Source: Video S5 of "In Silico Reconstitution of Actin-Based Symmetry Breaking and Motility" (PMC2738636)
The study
The authors combine a computer model of a viscoelastic actin network with experiments using purified proteins and no cells. Polystyrene beads 5 µm across, evenly coated with ActA, activate the Arp2/3 complex, so that an actin network is built at the bead surface.

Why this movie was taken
To follow the network's mechanical deformation in vitro, for comparison with the simulations. It is a single-panel, greyscale fluorescent speckle microscopy recording of one bead. The mix contained 7.5 µM actin (about 1 in 3,000 labelled with the red dye TMR), 3 µM profilin, 40 nM Arp2/3 and 56 nM capping protein. Only actin is labelled: brightness reports actin, and the sparse bright speckles act as marks fixed in the network that can be tracked. The printed clock runs from 70 s to 208 s over 20 frames (about 7 s apart if evenly spaced). Scale bar 5.0 µm. Whether this bead was closely confined between slide and coverslip is not stated.

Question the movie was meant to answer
How, if at all, do the shape and dimensions of the actin network and the position of the bead change over time?

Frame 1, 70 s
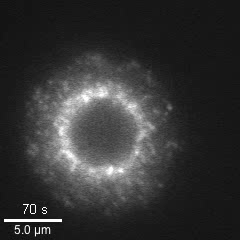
ActA spread over the bead recruits and activates Arp2/3, which branches new filaments off existing ones. Profilin-bound actin feeds their barbed ends, and capping protein soon stops each one, so the filaments stay short and the gel dense. Because assembly is confined to the bead surface, new network has to push older network outward. On a curved surface, each displaced layer must stretch around a larger circumference, so circumferential tension should build in the outer shell while the inner gel is squeezed against the bead. In other work on such beads, this stress ends in symmetry breaking: the shell ruptures and the bead moves off, propelled by a tail. The speckles, fixed in the network, will show whether this gel stretches, tears or flows.

At 70 s the bead is still enclosed on all sides, in a cloud about 13–14 µm across. Actin is densest in a band roughly 1.5–2 µm thick against the bead, as expected if assembly happens there, and thins into a speckled outer shell another 2–3 µm deep, presumably the oldest material. The shell is not perfectly even: outer actin is sparser toward the right and upper right, and the dense band is weakest on the right, slightly below the bead's middle. Either could be a weak point, but no open gap is visible, and one frame cannot show motion or stress.

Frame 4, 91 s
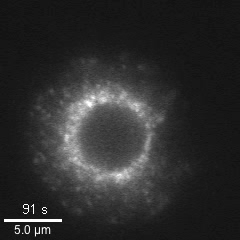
The actin shell gives way on the right flank of the bead, and abruptly: the network deforms little until 84 s, then parts within the single step to 91 s. Outer actin on either side of the break appears to separate along the bead's circumference, one edge swinging upward and the other downward, leaving a dim gap and only a thin actin band against the bead. Opposite the gap the band stays thick. This pattern suggests that stored circumferential tension is recoiling after a tear; local loss of assembly would not sweep the flanking network apart so quickly. The thin band may be inner gel left behind or newly made by Arp2/3. The 7 s sampling makes matching speckles across the break tentative.

The bead shifts almost 1 µm toward the right, but the shell opposite moves by a similar amount, so this is mostly shared drift, not yet propulsion. The gap opens nearer the narrow lower-right band than the sparse upper-right shell noted earlier.

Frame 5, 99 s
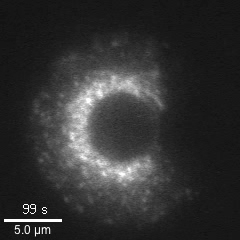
The rupture now cuts through to the bead: the thin inner actin band still bridging the gap at 91 s has parted, leaving the bead's right face almost bare and turning the shell into an open C. On the upper side a narrow strand stands slightly off the bead, probably the torn band peeling back; below, the dense gel ends bluntly. Outer speckles flanking the break appear displaced about 2 µm further up and down, so both edges are still recoiling. The release reaches the intact side too: there, speckles in the outer shell have drawn about 8% closer along the circumference since 84 s, those near the bead only about 4%, and the gel has thickened radially by roughly 15%. A shell that was stretched around its outside and squeezed radially would relax this way.

The bead moves about 1.2 µm right and upward, into the opening, while speckles in the shell opposite shift less than half as far. Unlike the earlier shared drift, this is displacement relative to the network. The dense band behind the bead widens by roughly 0.3–0.5 µm, which fits this decompression of older gel plus some gel newly added by Arp2/3. ActA on the bare face should nucleate again, but little new actin is visible yet.

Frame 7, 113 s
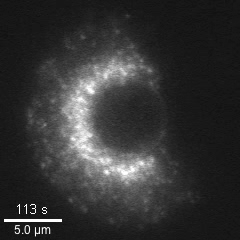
The torn shell keeps recoiling, but more slowly and lopsidedly. The upper arm swings back over the bead: its outer speckles travel roughly 3 µm up and left, most of it by 106 s, although matching them across the first step is tentative. The lower arm, which had recoiled by 99 s, now barely moves. The shell thus opens like a hinge. On its intact side the outer circumference goes on shortening, from about 8% to 12% since 84 s, and the gel is now about 20% thicker radially, with most of the change already made by 106 s. Such decay is expected as stored tension runs out against viscous resistance. The narrow torn strand beside the gap swings up and off the bead.

The bead advances about 1 µm upward and right, also slowing, while speckles in the dense upper-left band move roughly 0.6–1 µm leftward, away from it. Bead and network are therefore separating, as continued Arp2/3-driven assembly between them would produce. A dimmer layer now lies between the brightest gel and the bead, most clearly below and behind; it is probably newer, less compressed network. The exposed face carries a faint rim, possibly fresh actin nucleated by ActA, but no second thick shell forms there.

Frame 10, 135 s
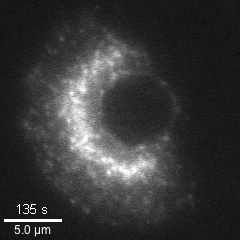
The bead is now leaving its old shell behind, with Arp2/3 building fresh network in the widening space between them. The bead advances another 1 µm or so right and upward, more slowly than before, while speckles in the dense upper-left gel move about 0.65 µm left and those below stay nearly still. The dimmer layer against the bead thickens on the left from a few tenths of a micrometre to about 1.3 µm. The old bright band keeps its speckle pattern, so this layer is mostly insertion of new, probably looser gel, not stretched old gel.

The upper arm still hinges open, its outer tip travelling roughly 2.5 µm leftward over 22 s. This weakens my earlier reading that tension was simply running out: growth beneath the arm probably also pushes it. The bead's exposed face gains a clearer, speckled actin rim by 135 s, suggesting that ActA is renucleating there, perhaps beginning a thin second shell.

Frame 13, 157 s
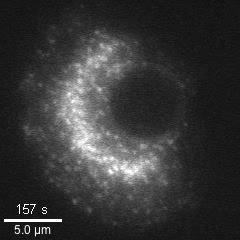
Arp2/3 at the bead surface now steadily builds a tail, and this growth carries the bead out of its broken shell. The bead moves about 0.9 µm further up and right in 22 s, close to the previous interval, so its slowing after the rupture has largely levelled off. One speckle shows where actin is added: it touches the bead's upper-left edge at 135 s and moves only about 0.3 µm, yet lies nearly 1 µm from the bead by 157 s. New gel has therefore been inserted at the surface, and the inner layer on the left thickens from about 1.4 to 2.3 µm.

The old dense band hardly shifts, probably because its bulk resists drag better than the bead. The upper arm swings left by about 1 µm, and its outermost tip by about 1.4 µm, roughly half their previous travel, while left and lower speckles creep slightly down and right, suggesting a small rotation of the whole shell.

On the leading face, the actin rim becomes broader but stays faint, so any second shell is too weak to halt the bead.

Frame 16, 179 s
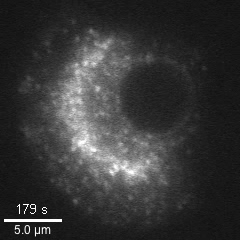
Arp2/3 at the rear of the bead keeps adding gel at an almost unchanged rate, so propulsion is now close to steady. The bead moves about 0.9 µm further right and upward in 22 s, roughly 2.5 µm/min. The speckle followed earlier shifts less than 0.2 µm, yet its distance from the bead doubles from about 1 to 2 µm, so nearly all the growth at the surface becomes bead movement. The inner layer on the left reaches about 3 µm and stays dimmer than the old band, probably because this gel forms without a closed shell squeezing it.

The old shell is becoming a passive anchor: lower speckles hardly move, and the upper arm swings left by only about 0.5 µm, half its previous travel. With the lower part still, the earlier suggestion of whole-shell rotation loses support.

A faint speckled rim travels with the bead's leading face, so ActA probably keeps nucleating there, but no dense second shell builds up.

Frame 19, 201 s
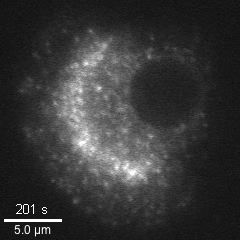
Arp2/3 at the rear of the bead goes on driving near-steady propulsion, now from an almost motionless support. The bead moves about 1 µm further right and upward in 22 s, close to its earlier pace. The speckle followed earlier shifts only about 0.1 µm, yet its distance from the bead grows from 2 to nearly 3 µm, so growth at the surface still converts almost entirely into bead movement. The newer gel on the left reaches about 4 µm and keeps its speckle spacing, showing little stretch.

The upper arm no longer swings measurably, and the left and lower speckles also stay in place. The shell's recoil has probably run out, and new growth no longer bends it noticeably.

On the upper flank, an actin speckle stays nearly fixed while the bead slides past, so side network is apparently being left behind to join the tail. Around the leading face, the rim becomes more diffuse and speckled, with some actin about 0.5 µm off the bead; it remains too sparse to confine it.

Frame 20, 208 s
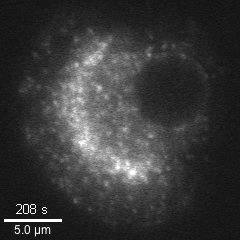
Arp2/3 is still inserting gel behind the bead, which moves about 0.4–0.5 µm further right and slightly upward in 7 s. This is at or slightly above the earlier pace, but one step cannot establish acceleration. The speckle followed earlier stays in place while its distance from the bead grows from just under 3 to about 3.3 µm. A small speckle also appears at the bead's lower-left edge, about where its surface lay at 201 s, probably labelled actin newly added there.

The old shell remains open and still: bright speckles in its left and lower parts keep their positions, supporting the view that its recoil is spent. The upper-flank speckle shifts only slightly, so side network is still being left behind.

On the upper leading face, the actin rim looks thinner and sharper, so ActA may be renucleating there or the bead may be pressing into sparse gel; a focus change is also possible. The rim does not stop the bead.

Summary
ActA on the bead activates Arp2/3, which branches new actin filaments at the surface. Profilin-actin extends them and capping protein keeps them short. Each new layer pushes older gel outward, so circumferential tension should build in the outer shell. At 70 s the shell encloses the bead. It holds its shape until 84 s, then parts on the right flank by 91 s, where the gel was already thinnest. By 99 s the break reaches the bead and the shell is an open C. Both outer edges recoil at first, the lower one by about 4 µm until 99 s, where it stops. The upper arm swings on quickly to about 106 s, then more slowly until about 172–179 s. On the intact side the outer shell shortens along its circumference by about 12% by 113 s, the inner band by about half as much, while the gel thickens radially by about 20%. The bead first shares the shell's drift, then moves into the opening. Speckles between bead and old shell stay nearly still as the bead recedes, so gel is being inserted at its rear surface. From about 113 s the bead advances steadily at about 2.5–3 µm/min. By 208 s it has moved about 7 µm from its start, leaving the old shell as a nearly fixed base for a newer, dimmer tail.

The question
The actin network changes from a closed shell about 13–14 µm across to an open C with a growing tail. It ruptures between 84 and 91 s and is cut through at 99 s. The opening between the dense arms widens from roughly 5–6 µm at 99 s to 8 µm at 113 s, 10 µm at 135 s and about 11 µm at 179–208 s. The newer gel on the left thickens from about half a micrometre at 113 s to about 4 µm at 201 s. The bead moves right and upward through the gap. The movie answers clearly for shape and bead position, and the shrinking circumference with radial thickening supports stored outer tension and radial compression. It shows strain rather than stress, however; speckle matching across the rupture is tentative, and one focal plane of one bead hides depth and variability.

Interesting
1. The outer shell parts by 91 s, while a thin inner band spans the gap until 99 s, then seems to peel back. The tear may run from the stretched outside inward, and the larger relaxation of the outer shell fits this. I am moderately sure, since the band could be new gel. Sub-second imaging, or cutting the outer shell with a laser, would test this.

2. After 99 s only the upper arm keeps hinging, and the bead's path bends upward during that swing, then back toward the right. Unequal stiffness, anchorage or rear growth could steer the bead. The asymmetry is clear, but its cause is a guess. Speckle tracking in many beads, with measured chamber spacing, would separate these causes.

3. Gel added after rupture stays dimmer than the old band, and the leading face forms only a faint rim. New gel may be less compressed because no closed shell confines it, or assembled more sparsely because it grows under less load; in other purified networks, load raises filament density (PMC9328761). I am moderately sure: bleaching should dim older gel more, but falling monomer supply could also contribute. Adding a second actin colour after rupture, replenishing monomer, and varying capping protein would test this.

